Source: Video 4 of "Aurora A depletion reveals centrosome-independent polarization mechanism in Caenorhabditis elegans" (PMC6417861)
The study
The authors film one-cell Caenorhabditis elegans embryos to study how the anterior-posterior axis is set up, and what the Aurora A kinase AIR-1 and centrosomes do in it.

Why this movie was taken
It belongs to an experiment in which embryos were squeezed, before symmetry breaking, into triangular PDMS micro-chambers (sides about 40 µm, depth about 25 µm) to change their shape. This embryo is depleted of AIR-1 by RNAi. Left panel: DIC. Right panel: merged fluorescence of the same embryo. Red is RFP::NMY-2 (non-muscle myosin, reporting the cortical acto-myosin network). Green is both GFP::PAR-2 (a polarity protein that can bind the plasma membrane) and GFP::SAS-7 (a centriole marker, used to track centrosomes), so the two share one colour. Fluorescence is described as maximum projections of z-stacks, one time point every 10 s. The printed clock (min:s) runs from 00:00 to 10:20. No scale bar.

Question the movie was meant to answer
In an AIR-1-depleted embryo of altered shape, does the distribution of PAR-2 change over time, and if so where, relative to the embryo's outline and the centrosomes?

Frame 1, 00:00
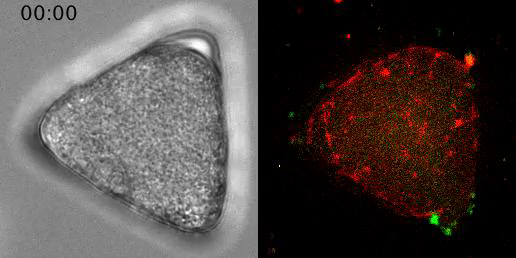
The subject is a single cell, the C. elegans zygote, squeezed into a triangle before it has chosen an anterior-posterior axis. Its cortex carries a contractile actomyosin network, reported by NMY-2. From work in normal embryos, the sperm-derived centrosomes, through AIR-1, locally weaken contractility; cortical flow then carries myosin and anterior PARs away, and PAR-2 binds the cleared membrane, marking the posterior. AIR-1 is depleted here, so the test is whether PAR-2 still finds a place on the membrane, and whether centrosome position or the imposed shape predicts it.

At present the cell looks unpolarised. NMY-2 forms scattered foci and short strands over the projected surface and along the edges, with no large cleared region. PAR-2 shows only diffuse, cytoplasm-like signal and no membrane domain. The brightest, most compact GFP focus sits on the cell's rim at one corner, called the sperm corner here. It is probably the SAS-7-marked centrioles brought by the sperm, since an unconfined AIR-1-depleted zygote of this study shows the same kind of single focus beside its sperm pronucleus. Dimmer specks next to it lie outside the cell and are probably shell material. A spot positive in both channels is probably a polar body; it marks the gap corner, where the cell has pulled away from the shell. A flat side joins these two corners, and a third corner lies opposite it. DIC shows granular cytoplasm without distinct pronuclei.

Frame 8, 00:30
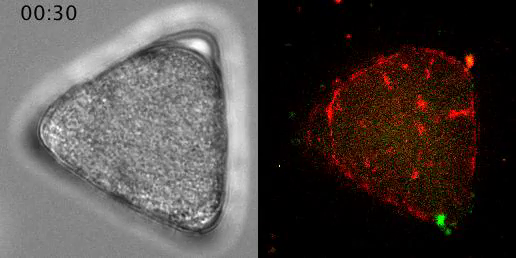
The zygote's cortex is contracting in local pulses but has not yet committed to a visible axis. NMY-2 foci brighten, fade and regroup within 10-20 s, as expected when myosin repeatedly assembles on actin, contracts and disassembles. Along the flat side, small foci gather into a dense bar reaching inward from the edge; this is probably local contraction or a shallow cortical fold, though DIC shows no clear furrow there.

NMY-2 also strengthens into an arc set back from the third corner, leaving little signal at the tip even though DIC shows cytoplasm filling it. Local clearing is possible, but incomplete z-coverage could look the same.

The compact GFP focus moves about 1.4 µm along the rim toward the tip of the sperm corner, while the specks outside the cell stay where they are. A body that keeps its shape as it moves fits SAS-7-marked centrioles carried just beneath the cortex, rather than PAR-2 spreading on membrane. No PAR-2 domain is visible.

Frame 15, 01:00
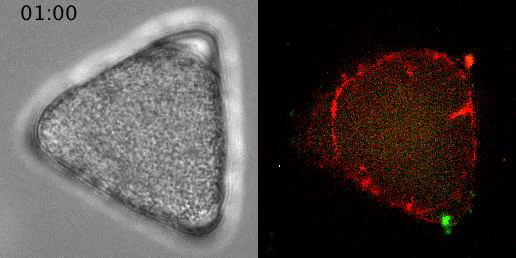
The zygote's actomyosin persists at the rim while its scattered surface foci drop out of view by 01:00. Some fade in place by 00:50 without streaming to one side, as pulses do when they disassemble. DIC focus also shifts at 01:00, however, and foci of this kind last for minutes in an unconfined AIR-1-depleted zygote of this study. The imaged depth has therefore probably left that surface, and a quieting of the cortex cannot be concluded.

The NMY-2 bar on the flat side lengthens inward by 00:40 and holds at 00:50. It looks shorter only at 01:00, with the focal shift, so its persistence still favours a shallow cortical ingression over a single pulse. The arc set back from the third corner also persists and becomes smoother.

The compact GFP focus, probably the sperm centrioles, advances about another 1 µm along the rim toward the tip of the sperm corner without spreading. Rim NMY-2 beside it is now weaker than elsewhere, but this corner may also be poorly covered in depth. No PAR-2 domain is visible.

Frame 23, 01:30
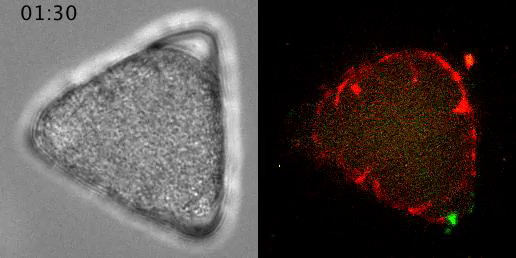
The zygote's cortex is still remodelling locally, with no shared direction that would set an axis. The NMY-2 arc behind the third corner holds until 01:10, breaks at 01:20, and by 01:30 keeps only its upper piece beside a new focus. Meanwhile NMY-2 appears nearer the corner tip, which argues against that corner having been cleared.

On the flat side, the NMY-2 bar remains extended inward until 01:20 and appears as a compact wedge at the edge by 01:30. DIC focus changes in the same 10 s step, so this need not be a retraction; a lasting fold seen at another depth would look the same. From the wedge, NMY-2 strengthens along the rounded edge facing the shell gap, where the cortex may be under tension.

The compact GFP focus keeps its shape as it rounds the sperm corner, moving about 1.5 µm along the rim. This fits SAS-7-marked centrioles lying within 1 µm of the cortex. PAR-2 has formed no membrane domain near them or elsewhere.

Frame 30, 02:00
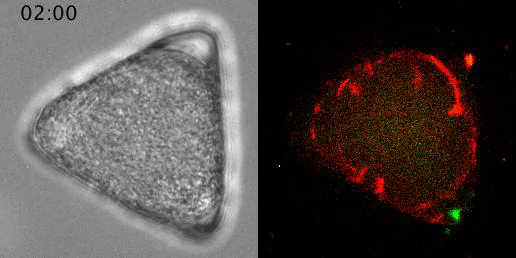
The zygote's cortex still shows no axis-setting flow, but its contractility is now concentrated on the edge facing the shell gap. There NMY-2 resolves from a patchy rim into a smooth, continuous cable, as expected of actomyosin under tension. The wedge at its end draws away from the flat side by about 1-2 µm, leaving a step between cable and rim. The cortex is probably being pulled inward at this fold, though DIC shows no obvious widening of the gap, so the fold may lie at only one depth.

Elsewhere NMY-2 stays in separate clusters, with one focus strengthening on the edge between the sperm and third corners.

The compact GFP focus, probably the sperm centrioles, has passed the tip of the sperm corner and lies close to the rim. NMY-2 beside it is about half as bright as on the rest of the rim. That could be local quieting, but the third corner is dim too, so poor depth coverage of the corners is just as likely. PAR-2 has not entered this myosin-poor membrane.

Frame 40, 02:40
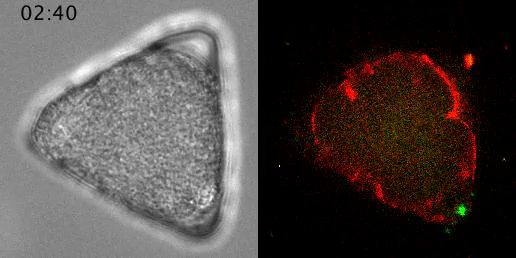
The zygote's contractility still folds the cortex at separate sites rather than driving a shared flow. Below the wedge, NMY-2 joins into a thin, curved rim that meets the cable at a sharp notch by 02:40. This supports a real ingression, with two rounded stretches of cortex meeting at a contractile fold. On the shoulder, the edge between the gap and third corners, forked NMY-2 condenses into one compact focus where DIC hints at a small indentation. Foci between the sperm and third corners fade in place. The thin arc set back from the third corner becomes more continuous.

Near the sperm corner, the inward-curving NMY-2 band disperses by 02:10 and a patch appears on the flat side.

The compact GFP focus moves 1-2 µm from the corner onto the flat side, while the specks outside the cell stay put. Such unspread movement fits SAS-7-marked centrioles and not a PAR-2 domain. PAR-2 remains cytoplasmic although NMY-2 beside the centrioles stays weak.

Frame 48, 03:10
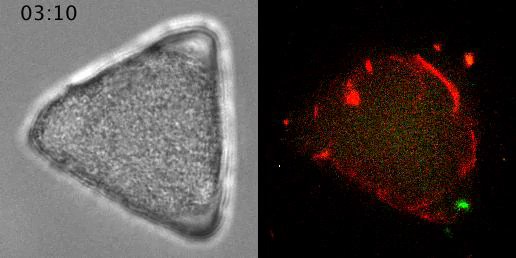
The zygote's cortex is still contracting at separate sites, with no shared flow away from one pole. NMY-2 keeps its inward hook at the notch through 03:00. At 03:10 the hook disappears, the shoulder focus becomes a much brighter, rounded mass, and NMY-2 brightens near the third corner, all in one 10 s step. DIC texture changes and specks appear outside the embryo in that step, so the imaged depth has probably shifted. A fold relaxing, or cortex suddenly gathering at the shoulder, cannot be concluded. Within each depth, the cable and the shoulder focus both persist.

The compact GFP focus creeps about 1 µm farther from the tip of the sperm corner along the flat side, mostly by 03:00, staying within 1 µm of the rim. This again fits sperm centrioles beneath the cortex. NMY-2 beside them remains weak, but PAR-2 still forms no membrane domain there.

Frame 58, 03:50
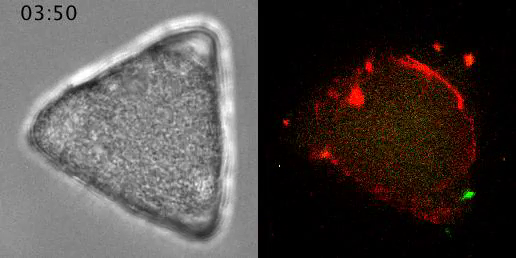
The zygote's cortex still shows no shared flow away from one pole. Contractility stays concentrated at the shoulder and in the cable facing the shell gap. The NMY-2 mass at the shoulder remains bright throughout this interval, outlasting the usual 10-20 s pulses, and shifts about 1 µm inward with a thin tail toward the edge, which suggests a stable local ingression. The cable persists too, while NMY-2 thins along the flat side. A small step still separates the two rims at the notch. NMY-2 also strengthens near the tip of the sperm corner, which argues against this corner being cleared.

The centrioles are beginning to resolve. The compact GFP focus shows two lobes about 1-1.5 µm apart at 03:20-03:30, merges in projection, and creeps another 2 µm or so up the flat side by 03:50. Two separable bodies fit a SAS-7-marked pair and not membrane PAR-2, which still forms no domain. DIC reveals a smooth, granule-poor patch beneath the shoulder-to-cable edge, possibly an emerging pronucleus.

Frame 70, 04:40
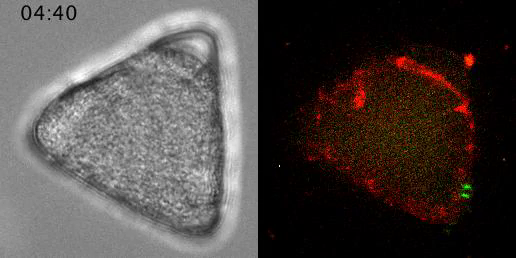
The zygote's centrosomes now resolve as a pair. The compact GFP focus separates by 04:10 into two discrete SAS-7 foci about 2 µm apart, which stay paired and turn to lie along the flat side near the sperm corner. They sit about 1 µm from the cortex. NMY-2 there is weak but present, and somewhat stronger by 04:40 than at 03:50, while PAR-2 forms no domain beside them. Centrosome proximity has therefore not led to PAR-2 loading or lasting myosin clearing, as expected if AIR-1 is needed to relay the cue.

Contractility otherwise persists in the cable. At 04:40 the NMY-2 hook reappears at the notch and the shoulder mass becomes narrow, just as specks outside the embryo vanish and DIC focus changes. This is probably a return to an earlier depth rather than a change in the cortex, so the fold at the notch has probably lasted throughout. The possible pronucleus also becomes unclear with this shift.

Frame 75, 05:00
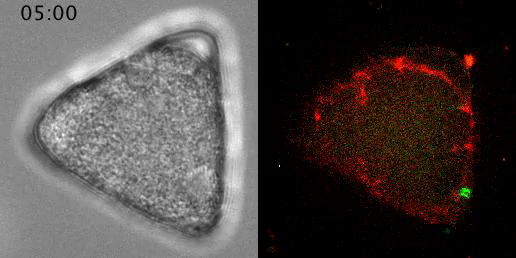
The zygote's centrosomes remain a close pair beside the flat side, and a likely sperm pronucleus now appears next to them. DIC shows a smooth, granule-poor patch just inside the two GFP foci, faint at 04:50 and clearer at 05:00. This strengthens the SAS-7 identification, since sperm bring in both centrioles and paternal DNA. The foci hold their spacing until 04:50, then draw into one compact, ring-like clump by 05:00. The pair has probably tilted along the viewing axis, shortening its projected separation, rather than rejoined.

A smooth patch also returns beneath the shoulder-to-cable edge, possibly the oocyte pronucleus, though it is less distinct.

The cortex still shows no polarising response to the nearby centrosomes. NMY-2 instead gathers into a new focus with an inward extension on the flat side, between them and the notch, while the shoulder mass and the notch end of the cable weaken. PAR-2 forms no visible membrane domain.

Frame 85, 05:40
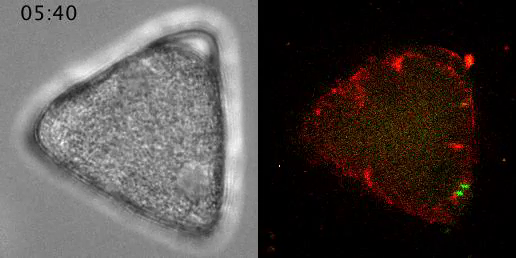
The zygote's centrosomes stay a stable pair between the flat-side cortex and the sperm pronucleus, which now shows as a rounder, clearer granule-free disc about 5 µm across. The SAS-7 foci reappear as two by 05:10 and remain about 2-3 µm apart while the pair turns slightly, supporting the earlier view that they had overlapped in projection.

Cortical contractility is meanwhile being redistributed. The NMY-2 cable facing the shell gap holds until 05:10, then thins and fragments by 05:40. As it goes, a faint second outline of the cell, lying a few micrometres farther out and touching the polar body, gains NMY-2. The fold that held the cable is probably relaxing and the surface beside the polar body taking over as the cell edge, though the two may lie at different depths. NMY-2 condenses into a compact spur between the sperm and third corners, and the flat-side focus becomes a short bar inside the rim, as expected of a narrow ingression. NMY-2 beside the centrosomes is now close to the rim average, so they drive no clearing.

A small spot positive in both channels lies at the notch. It may be PAR-2 at a fold, but it is too small and ambiguous to call a domain.

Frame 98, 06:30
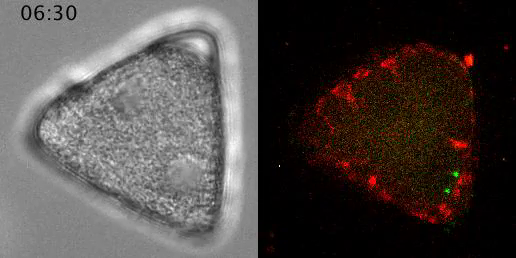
The sperm pronucleus leaves the cortex with its centrosomes, and pronuclear migration is probably starting. The SAS-7 foci stay about 2-2.5 µm apart from 05:50 to 06:20, then project nearly 4 µm apart at 06:30; a tilt in depth could explain this as well as separation. Pair and pronucleus together move about 2 µm inward. The presumed oocyte pronucleus becomes a clearer smooth patch and shifts inward from the shoulder, narrowing the gap between them. Microtubule-dynein forces drive such migration in normal embryos and probably do so here.

The cortex still makes no visible response to the centrosomes, and NMY-2 on the nearby flat side reaches the rim average. Foci between the third and sperm corners drift about 2 µm toward the sperm corner, that is, toward the centrosomes' side, opposite to a normal polarising flow. A thin NMY-2 line runs along the outer surface facing the shell gap at 06:00, then becomes patchy by 06:20.

A faint GFP trace now appears on the membrane beside the polar body, possibly the first PAR-2 there. The dual-positive spot at the notch fades. Specks outside the sperm corner are shell material and do not change.

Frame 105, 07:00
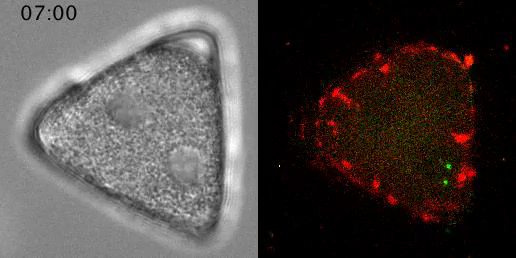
PAR-2 is probably beginning to load onto membrane far from the centrosomes. A thin GFP line appears along the curved edge beside the polar body and continues onto the upper flat side, faint at 06:40 and clearer by 07:00. NMY-2 alone gives no such GFP elsewhere on the rim, so the line is not spill-over from myosin. The sperm corner shows no rim GFP; the specks near it lie outside the cell.

The pronuclei move toward each other. The presumed oocyte pronucleus moves about 2.5 µm inward and the sperm pronucleus 1-2 µm, narrowing the gap from roughly 20 to 17 µm. The SAS-7 foci hold near 4 µm apart until 06:40, close to about 2.5 µm at 06:50, then reopen to just over 3 µm, so the pair is probably tilting in depth.

The cortex has begun to move in one sense around the cell outline. NMY-2 foci drift along the flat side from the sperm corner toward the gap corner, and from the third corner back toward the sperm corner. This is a circulation, not a flow away from the centrosomes. NMY-2 strengthens into a compact mass on the flat side beside them and the nearby bar widens into a wedge, while clumps at the sperm corner fade.

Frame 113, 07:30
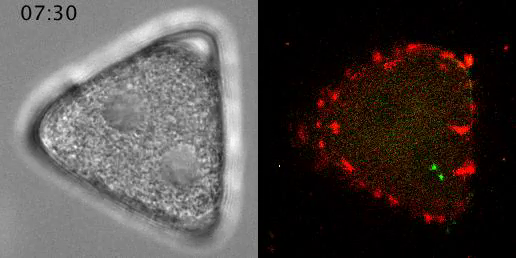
PAR-2 is strengthening on membrane away from the centrosomes. The GFP line along the curved edge next to the presumed polar body brightens from 07:20 to 07:30, and weaker signal continues onto the upper flat side. Persistence along the outline favours membrane PAR-2, though overlap with NMY-2 shows this cortex is not cleared of myosin. No other stretch of rim, including the sperm corner, gains GFP, so a single site is loading.

The sperm pronucleus moves about 1 µm inward and its centrosomes about 2 µm, so the SAS-7 foci now project over the pronucleus rather than its cortical side. Their spacing drops from about 3 to 2 µm by 07:20, then partly reopens as the pair turns, again fitting rotation in depth. The oocyte pronucleus barely advances.

On the flat side, NMY-2 condenses into a second inward-pointing wedge beside the centrosomes, probably another ingression. Both wedges drift toward the gap corner at roughly 2-3 µm per minute, while foci between the third and sperm corners move toward the sperm corner. Granules just beneath that edge drift the same way. The cortex thus circulates around the cell instead of flowing away from one pole.

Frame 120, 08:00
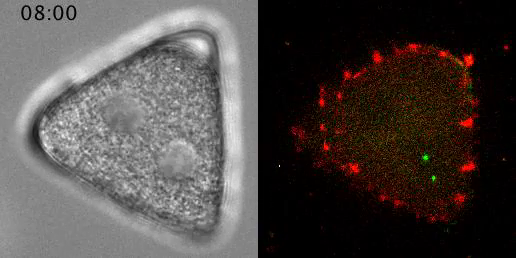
The sperm pronucleus is still migrating toward the oocyte pronucleus, and its centrosomes are now probably separating. SAS-7 spacing widens from about 2.5 to 4 µm by 07:40, then holds near 4.5 µm through 08:00 while the pair turns. Being wider and steadier than before, this is less easily explained by tilt alone. The pair moves nearly 2 µm inward against about 1 µm for the sperm pronucleus, bringing one centrosome to its inner side. The pronuclear gap shrinks to about 14 µm.

PAR-2 remains as a thin, more continuous line on the curved edge beside the presumed polar body, reaching about 5 µm down the upper flat side. Its persistence strengthens the case for membrane loading far from the centrosomes, although NMY-2 is still present there. The sperm corner carries no membrane PAR-2.

The two NMY-2 wedges on the flat side shorten toward the edge by 08:00, probably as the ingressions relax, and keep drifting toward the gap corner. A new focus forms closer to the sperm corner. The circulation around the outline continues, with no flow away from a pole.

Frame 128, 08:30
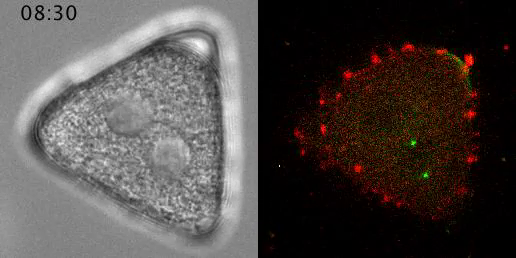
PAR-2 is strengthening its hold on the membrane at the gap corner beside the presumed polar body, far from the centrosomes. The line along the curved edge brightens and broadens, and the stretch on the upper flat side is clear by 08:20, where NMY-2 haze has thinned. This is the first sign of PAR-2 and myosin sorting apart locally, possibly as PAR-2 displaces anterior PARs. Bright NMY-2 foci still lie beside and within the domain, so clearing is incomplete.

The centrosomes move farther apart: SAS-7 spacing jumps from about 4.5 to 6.5 µm by 08:10, then holds near 7 µm. This confirms separation beyond tilt alone, and the foci now lie on different sides of the sperm pronucleus. Both pronuclei advance 1-1.5 µm, narrowing their gap to about 12 µm.

NMY-2 on the flat side shrinks into smaller foci and fades near the sperm corner. The foci weaken while they move, about 1-1.5 µm along the flat side toward the PAR-2 domain. Beyond the domain, foci on the shoulder move away from it. The cortex is still circulating in one sense, so this motion does not clear myosin from the domain on both sides.

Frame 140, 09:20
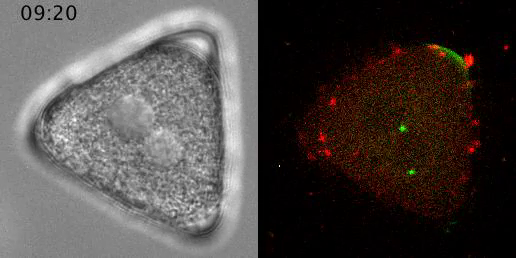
PAR-2 is consolidating a real membrane domain beside the presumed polar body, now far from both centrosomes. The patchy line thickens into a smooth crescent along the curved edge and roughly doubles in brightness, while NMY-2 overlap within it shrinks, although foci remain at its margin. The flat-side stretch stays weak, and neither of the other corners shows membrane PAR-2, so loading is confined to this one corner.

The crescent's shoulder end advances about 2 µm toward the third corner, and the NMY-2 foci there move the same way by about 2-2.5 µm. On the other side, flat-side foci move toward the crescent. Both belong to the circulation around the cell outline, so they are not evidence of flow away from PAR-2; the moving cortex may instead carry the domain's edge along. Elsewhere, NMY-2 foci fade, leaving a few at the third corner and on the flat side, as contractility declines across the cell.

The pronuclei now appear to touch, mainly through the sperm pronucleus's advance. SAS-7 spacing widens to about 8.5 µm by 08:50 and 9 µm by 09:20, with one centrosome near the pronuclear contact.

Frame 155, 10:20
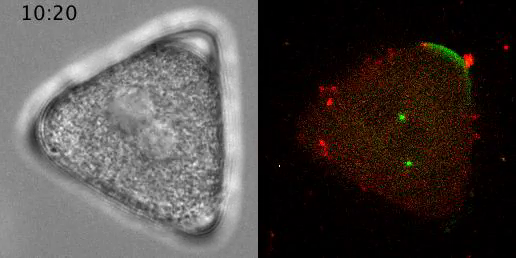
PAR-2 is strengthening and slowly spreading from its corner domain. The crescent becomes nearly continuous along the curved edge, and its shoulder end advances a little over 1 µm, keeping pace with the NMY-2 focus at that margin. On the flat side, PAR-2 brightens again along about 5 µm of membrane, but its far end moves little. NMY-2 foci inside the crescent fade by 10:10, leaving one at its shoulder end, which fits PAR-2 and myosin sorting apart.

The cortex keeps circulating more slowly in one sense: shoulder foci move away from the domain while fading flat-side foci move up to 2 µm toward it. PAR-2's leading edge moves with this motion, so transport may help shift the boundary. The rising brightness within the crescent still points to local loading from the cytoplasm.

The touching pronuclei shift by about 2 µm away from the sperm corner, and the midpoint of the centrosome pair comes closer to the cell centre, so they are probably centring; SAS-7 spacing stays near 9 µm.

By the movie's end, PAR-2 has polarised one corner late, roughly 15 µm from the nearer centrosome. This fits an AIR-1-independent route, possibly guided by curvature, but one embryo cannot separate curvature from proximity to the presumed polar body.

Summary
The zygote polarised late, at one corner, without a cell-wide flow away from any pole. Early on, its actomyosin pulsed locally, then built persistent ingressions and an NMY-2 cable facing the shell gap (about 02:00-05:10), which fragmented by 05:40 as an outer surface beside the polar body took over as the cell edge. Several abrupt NMY-2 changes (01:00, 01:30, 03:10, 04:40) coincide with focal shifts. A compact GFP focus, tracked without a break from 00:00, rounds one corner just beneath the cortex and resolves into two SAS-7 foci by 04:10, beside the likely sperm pronucleus (clear by 05:00). In normal embryos, nearby centrosomes acting through AIR-1 quiet the cortex. Here rim NMY-2 beside them was about half the average at 01:00-03:50, possibly because corners were poorly covered in depth, but returned to the average by 05:40 while they were still about 2 µm away. PAR-2 never loaded there.

From about 06:00 to the end, NMY-2 foci circulated in one sense around the cell outline at about 1-3 µm per minute. The pronuclei approached from about 06:30, the centrosomes separated clearly by 08:10, and the pronuclei appeared to touch by 09:20. PAR-2 appeared faintly beside the presumed polar body (06:20-07:00), strengthened by 08:30 and formed a crescent by 09:20. NMY-2 faded within it and across much of the cortex, so PAR-2 probably loaded locally as contractility declined.

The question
Yes, in this embryo PAR-2 distribution changes. It has no recognisable membrane domain through 05:00, a faint line by 07:00, and a bright crescent at 10:20 on the rounded corner facing the shell gap, with a weak extension of about 5 µm down the flat side. That corner lies at the other end of the flat side from the one the centrosomes occupied from the start, and the crescent is still roughly 15 µm from the nearer centrosome at the end. No other corner gains membrane PAR-2; the GFP specks at the sperm corner lie outside the cell. The movie answers time and place clearly, but cause only partly, because curvature, the polar body and the shell gap coincide here. In the companion AIR-1-depleted triangular embryo, PAR-2 also forms at two corners with neither polar body nor large gap at their tips, so neither seems to be required. Most AIR-1-depleted embryos of normal shape enrich posterior PARs at both poles (PMC9799973).

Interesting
1. PAR-2 forms on the surface just outside the place where the NMY-2 cable had broken up (02:00, 05:40, 07:00). Loss of tension or myosin might permit loading. The order is clear, causality is a guess, and focal shifts affect the cable. Local optogenetic RhoA activation or inhibition would test it.

2. The cortex circulates around the cell while PAR-2 loads, and the crescent's leading edge moves with it (about 5 µm from 08:00 to 10:20). Transport might shift the domain after loading begins. Rotational cortical flow is known in compressed zygotes at cytokinesis (PMC6803361); whether confinement drives it here is a guess. Comparing PAR-2 edges in embryos with and without rotation, or after lowering myosin activity, would test it.

3. Centrosomes separate to about 9 µm and the pronuclei meet although AIR-1 is depleted. Either these steps need little AIR-1 or some remains. The movements are clear; the reason is not. Measuring AIR-1 levels and microtubules, with stronger depletion, would distinguish them.

